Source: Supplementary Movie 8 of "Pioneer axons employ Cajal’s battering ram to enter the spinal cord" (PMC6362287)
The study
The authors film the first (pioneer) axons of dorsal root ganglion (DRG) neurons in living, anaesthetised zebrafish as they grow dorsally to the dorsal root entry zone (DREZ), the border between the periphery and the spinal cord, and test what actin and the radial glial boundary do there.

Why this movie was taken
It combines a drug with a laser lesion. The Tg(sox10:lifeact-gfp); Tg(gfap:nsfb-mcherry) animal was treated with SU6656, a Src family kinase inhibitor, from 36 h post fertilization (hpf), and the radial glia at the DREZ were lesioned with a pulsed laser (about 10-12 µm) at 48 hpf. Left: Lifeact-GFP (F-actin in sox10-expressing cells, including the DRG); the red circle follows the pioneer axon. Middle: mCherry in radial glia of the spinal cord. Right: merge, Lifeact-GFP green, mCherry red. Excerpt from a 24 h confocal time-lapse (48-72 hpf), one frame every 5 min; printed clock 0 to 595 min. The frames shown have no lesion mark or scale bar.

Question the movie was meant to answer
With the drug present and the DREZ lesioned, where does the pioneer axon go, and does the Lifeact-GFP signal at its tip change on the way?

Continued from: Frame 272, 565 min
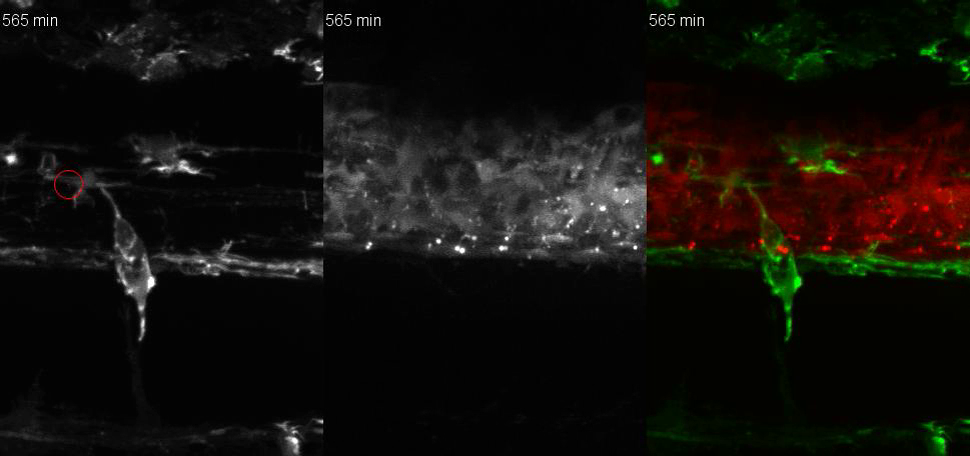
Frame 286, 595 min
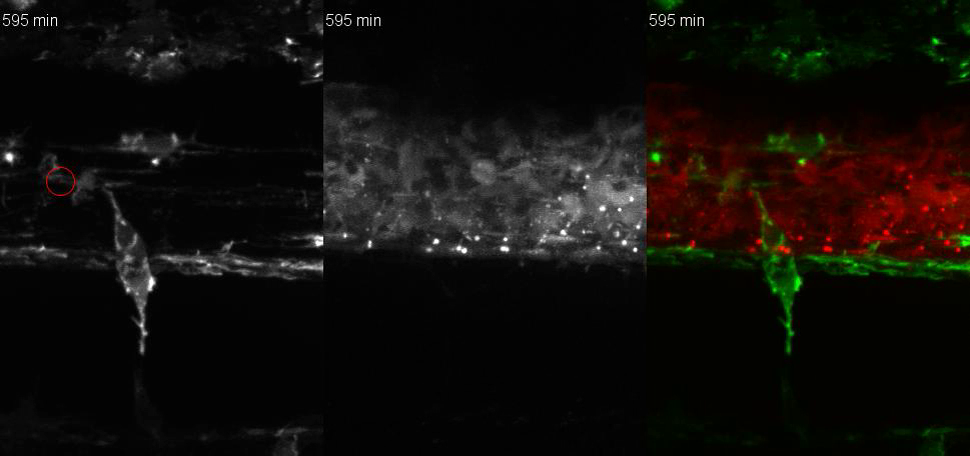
The pioneer axon ends the movie with its shaft intact up to the lengthwise fibres. The lengthwise segment at its end has faded almost to its earlier faint level, and the tracked tip on the other side lies slightly farther along the body axis by 595 min, without a Lifeact-GFP focus. Over the whole movie, the axon stalled, lost F-actin and withdrew, regrew, reached the fibre level by 285 min and then met a lengthwise process there, all without a lasting invasive-type actin structure. That course fits entry through a weakened boundary by ordinary protrusion, which would make strong tip actin less necessary once glial resistance falls. The tracked tip's continuity is still hidden by the dim profile, however, and the radial glia show no gap beside the shaft.

The ganglion's ventral process lengthens again and bears fine side spikes by 595 min, so its earlier shortening was a pause in exploration.

The mCherry-positive cell beneath the branched cell is now a bright, rounded body. The branched cell's ventral F-actin shortens from about 580 min to a single knob that still touches it, then F-actin concentrates at both ends of the branched cell. The knob suggests a contact with the rounded cell, which could be a dividing or dying radial glial cell; the two have not separated by the end.

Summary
A DRG pioneer axon must grow dorsally, cross the radial glial boundary at the DREZ and join lengthwise tracts in the cord. Other work links crossing to Src-dependent, actin-rich invasive structures at the tip (PMC6996490). Here the axon stalled until about 110 min, with tip Lifeact-GFP rising to about twice its starting level at 35–50 min, then falling by about half from 75 min. It withdrew to a stub by 135 min, stayed short until about 205, and regrew from 220 min. Its end reached just below the lengthwise fibres by 285 min and then held. From about 410 min a lengthwise segment brightened at the shaft's end, peaked near 485 min when the two looked continuous, and had largely faded by 575. The tracked tip moved the opposite way along the cord. No lasting focus formed. Actin stayed dynamic elsewhere: ganglion cells rounded and reshaped, the ventral process grew and shortened, and a branched cell in the cord remodelled and migrated. Radial glia opened no gap that followed the axon; the dim patch around it evened out by about 400 min.

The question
Largely. With drug and lesion combined, the route is dorsal, back to a stub, dorsal again to the fibre level by 285 min, then apparently along the cord both ways: a visible lengthwise process on one side, and the tracked but faint tip on the other. Paired lengthwise branches are the normal sign of entry, and an untreated, unlesioned axon in the same study forms them. This favours entry, but a lateral view without depth does not prove it, and the dim profile hides continuity with the tracked tip. The tip's actin fluctuates, with rises at 35–50, 230 and 310 min, without a sustained focus. In that untreated axon, by contrast, a compact bright focus lasts about 3 h before turning, although display brightness differs between movies. This supports entry without strong invasive actin once glial resistance falls. The lesion is not marked, so its part is inferred.

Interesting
1. Radial glial mCherry becomes punctate: bright spots rise from about 12 to 47 after correcting for overall dimming, especially along the ventral cord. The untreated, unlesioned animal shows a similar rise, so drug and lesion need not be the cause; age, lysosomal build-up of mCherry or imaging are likelier. A lysosomal marker and animals imaged only at the end would separate these.

2. A ganglion cell rounds by 135 min as the axon withdraws, then shows facing actin bands from about 190 min and separate outlined compartments by 240. This looks like division (moderate confidence). In zebrafish DRGs, newly differentiating neurons are not seen to divide but neighbouring sox10-expressing cells do (PMC3438120), so the cell may be a progenitor beside the neuron. A histone reporter with a neuronal membrane marker would test this.

3. The branched cord cell migrates along the cord from about 310 min, sends a branch to the fibres beside the axon's end at 380–390 min, and later lays F-actin against a radial glial cell that brightens and rounds from about 555 min. Oligodendrocyte progenitors are known to contact the DREZ after axon entry (PMC9207214). The movements are certain; identity, contact and the rounded cell's fate are not. An olig2 reporter, depth-resolved volumes, and markers of mitosis and cell death would help.

